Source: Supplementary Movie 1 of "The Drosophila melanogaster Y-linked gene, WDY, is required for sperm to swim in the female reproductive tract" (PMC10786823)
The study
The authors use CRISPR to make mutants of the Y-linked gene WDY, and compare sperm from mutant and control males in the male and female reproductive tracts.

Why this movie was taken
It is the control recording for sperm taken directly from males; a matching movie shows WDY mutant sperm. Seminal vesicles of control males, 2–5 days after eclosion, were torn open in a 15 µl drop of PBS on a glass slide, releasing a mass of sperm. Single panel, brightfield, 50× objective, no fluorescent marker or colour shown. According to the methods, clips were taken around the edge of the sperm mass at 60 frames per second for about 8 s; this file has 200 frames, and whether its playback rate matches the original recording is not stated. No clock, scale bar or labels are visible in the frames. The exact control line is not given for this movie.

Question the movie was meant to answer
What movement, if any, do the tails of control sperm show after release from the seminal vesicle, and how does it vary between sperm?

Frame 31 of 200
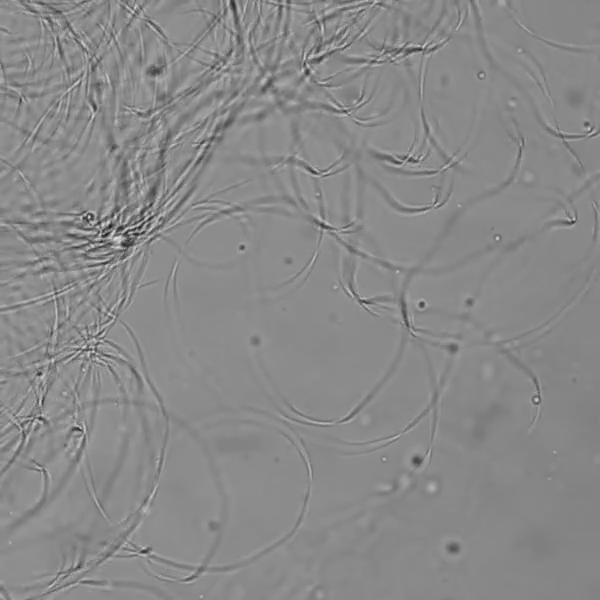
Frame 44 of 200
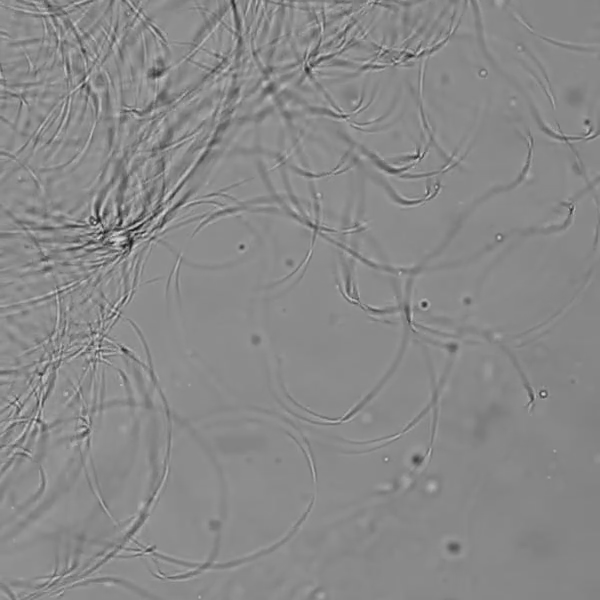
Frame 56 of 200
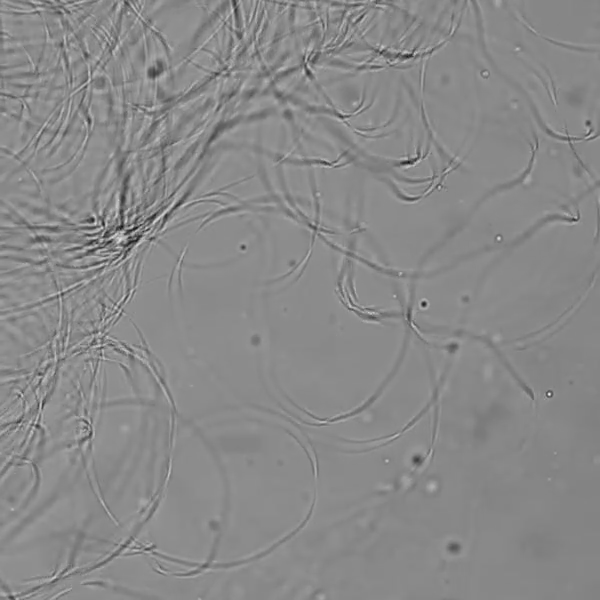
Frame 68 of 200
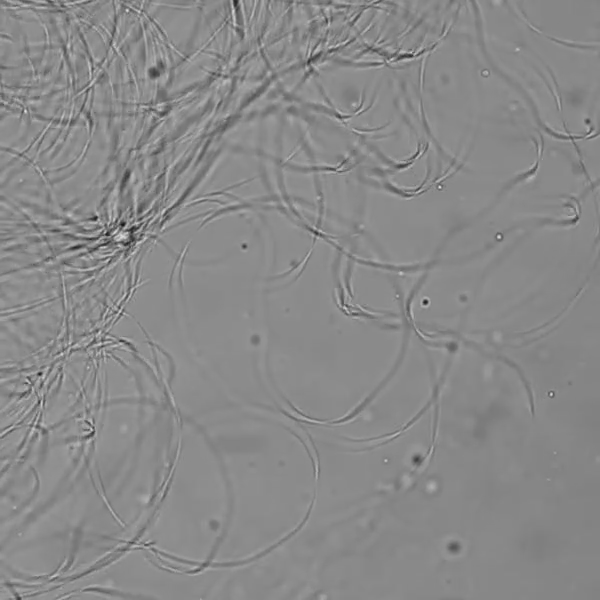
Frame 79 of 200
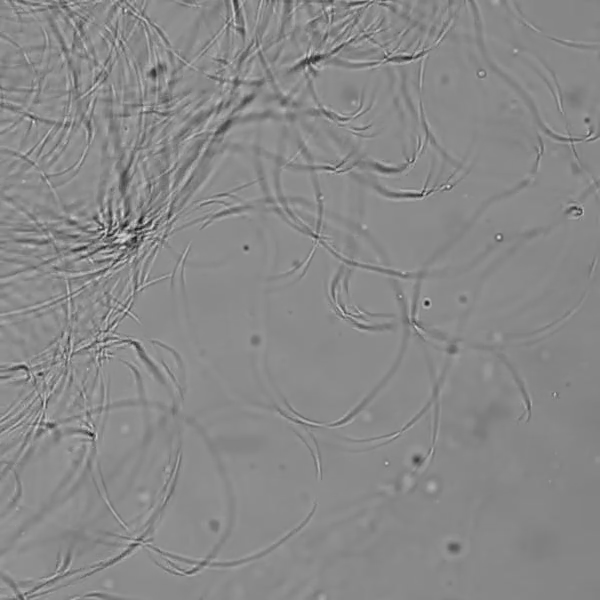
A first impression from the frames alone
Bends start at the free end and run toward the mass while the free end shifts outward. The notes follow swings that reach the outer stretch first and the inner stretch later, and the contact sheets show the hooked end moving outward to the limit of view while the nearest particle moves much less. A wave running inward should push a smooth flagellum outward, so the two observations agree. If this end is the tail tip, the wave is reversed from the usual head-to-tip direction. If it is the head, the direction is ordinary. The background does not raise wave direction. Straightening of the shaft could also carry the end outward.

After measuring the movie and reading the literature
Sperm-tail bends run inward from a hook
On one beating fly sperm tail (or small bundle) at the edge of a released sperm mass, bends travel from an outer hook toward the mass while the hook creeps outward, but thin strands continue past the hook, so it is probably a fold rather than the free end and the movie cannot say whether the wave is reversed.

What the movie cannot show comes first. No head or tip is labelled, and the end of this tail is never in focus, so the central question, whether the wave is reversed, cannot be answered here.

What is seen is a tail, or small bundle, projecting from the sperm mass and ending visually in a dark hook. On its shaft, bends travel from hook to mass in 6 of 6 windows between frames 24 and 163, at about 14-18 px/frame. In a frame moving with the hook, 5 of 5 windows agree and exceed shuffled frames. A second tracer and beat-by-beat crossings agree. Synthetic waves of both directions are recovered, though one background patch gave a weak false inward value. Published beat rates fit if the file runs at 60 frames per second, so direction reversal by slow sampling is unlikely. The hook also shifts outward by about 47 px; the nearest particle moves about 18 px, partly the same way, and another dark object was tracked about 35 px in a different direction.

The 'free end' is the weak part. Thin strands turn back past the hook and blur out, and the beat's phase map looks continuous from strand to shaft. A fold in a nearly 2 mm sperm is the simplest reading (about 60%). I tested whether the wave actually comes through the fold: only 4 of 15 fits on the strand beat the shuffles, 3 toward the hook and 1 away. That part is therefore suggestive, and a curled free end remains possible.

Across movies, 3 of 5 measured hooks carry inward waves: 2 of 2 in this movie, 1 of 2 in Movie 3 and 0 of 1 in Movie 4. The Movie 4 hook, on mutant sperm, advances outward although its waves run toward it, which counts against a general link between inward waves and outward creep. Cause was not tested; straightening or flow could contribute.

The paper plots beat frequency, not wave direction, in Fig. 3 and Supplementary Fig. 6, and its text adds only that kymographs show a travelling wave. The nearest paper opened, PMC3098850, shows labelled sperm moving tail-first in females. I recall, but could not open, a 2011 report of waves in both directions. What remains is one orientation-blind example of a known kind of behaviour. Labelled heads or tips with focus stacks would settle it.

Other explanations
1. Curled free tail tip with a true tip-to-base wave: 0.2. For: inward waves and outward advance; such waves recalled for this species. Against: thin strands continue past the hook, no tip label.
2. Free end is the head or head-proximal tail, ordinary base-to-tip wave: 0.12. For: direction fits. Against: no head resolved, same strand problem.
3. Passive dragging or whole-mass motion: 0.04. Against: ordered lag of about 0.5-0.7 cycle, 5 of 5 windows above shuffles. Not excluded: a bundle driven by neighbours.
4. Aliasing reversing the direction: 0.04. Against: local frequencies match published Hz at 60 fps. For: file rate is unstated, and frame-difference spectra have peaks at 0.20 cycles/frame in Movie 2 (11 times median) and Movie 3 (7 times), though only 1.3 times in this movie, whose 0.25 peak may be twice the beat.
Thrust as cause of the creep is untested. Main hook and one Movie 3 hook advance outward with inward waves, but the Movie 4 hook (WDY mutant) advances outward (leftmost x 407 to 379, frames 30-78) with waves running toward it. Straightening or flow remain open.

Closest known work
PMC3098850 (Kottgen 2011, opened): with heads and tails labelled, 220 of 222 Drosophila sperm move tail-first in the female tract; beat frequency measured on sperm released from seminal vesicles. Same: species, preparation type, possible tail-leading motion. Differs: ends labelled, movement in females, no wave-direction measurement in passages read. What is left as new: a measured inward wave on one unlabelled hooked shaft from a seminal vesicle, orientation unknown.
Yang and Lu 2011 (Biol Reprod; recalled, not found in checks, not opened): both base-to-tip and tip-to-base waves in Drosophila sperm. A lead; if right, even the reversed reading is known.
PMC7802972 (opened): no wave direction in passages read. PMC9536576, PMC7595685 (search openings only): tip-to-base waves in trypanosome and Leishmania flagella. PMC10786823 (source, opened): frequency only.

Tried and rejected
Fixed-line pixel kymographs and whole-crop spectra were dominated by drift. Phase maps with zero-filled drift correction gave an edge artefact and were redone. Movie 2 arcs gave slow or weak motion with no reliable direction. The claim that the wave is shown passing from the return strand through the hook was tested on 3 paths and 5 windows and dropped to 'suggestive'. Resampling to 25 fps (8 s x 25 = 200 frames) was considered and judged unlikely: 0.09-0.12 (Movie 2) and 0.27-0.30 cycles/frame (Movie 3) become 5-7 and 16-18 Hz at 60 fps, within the published ranges.

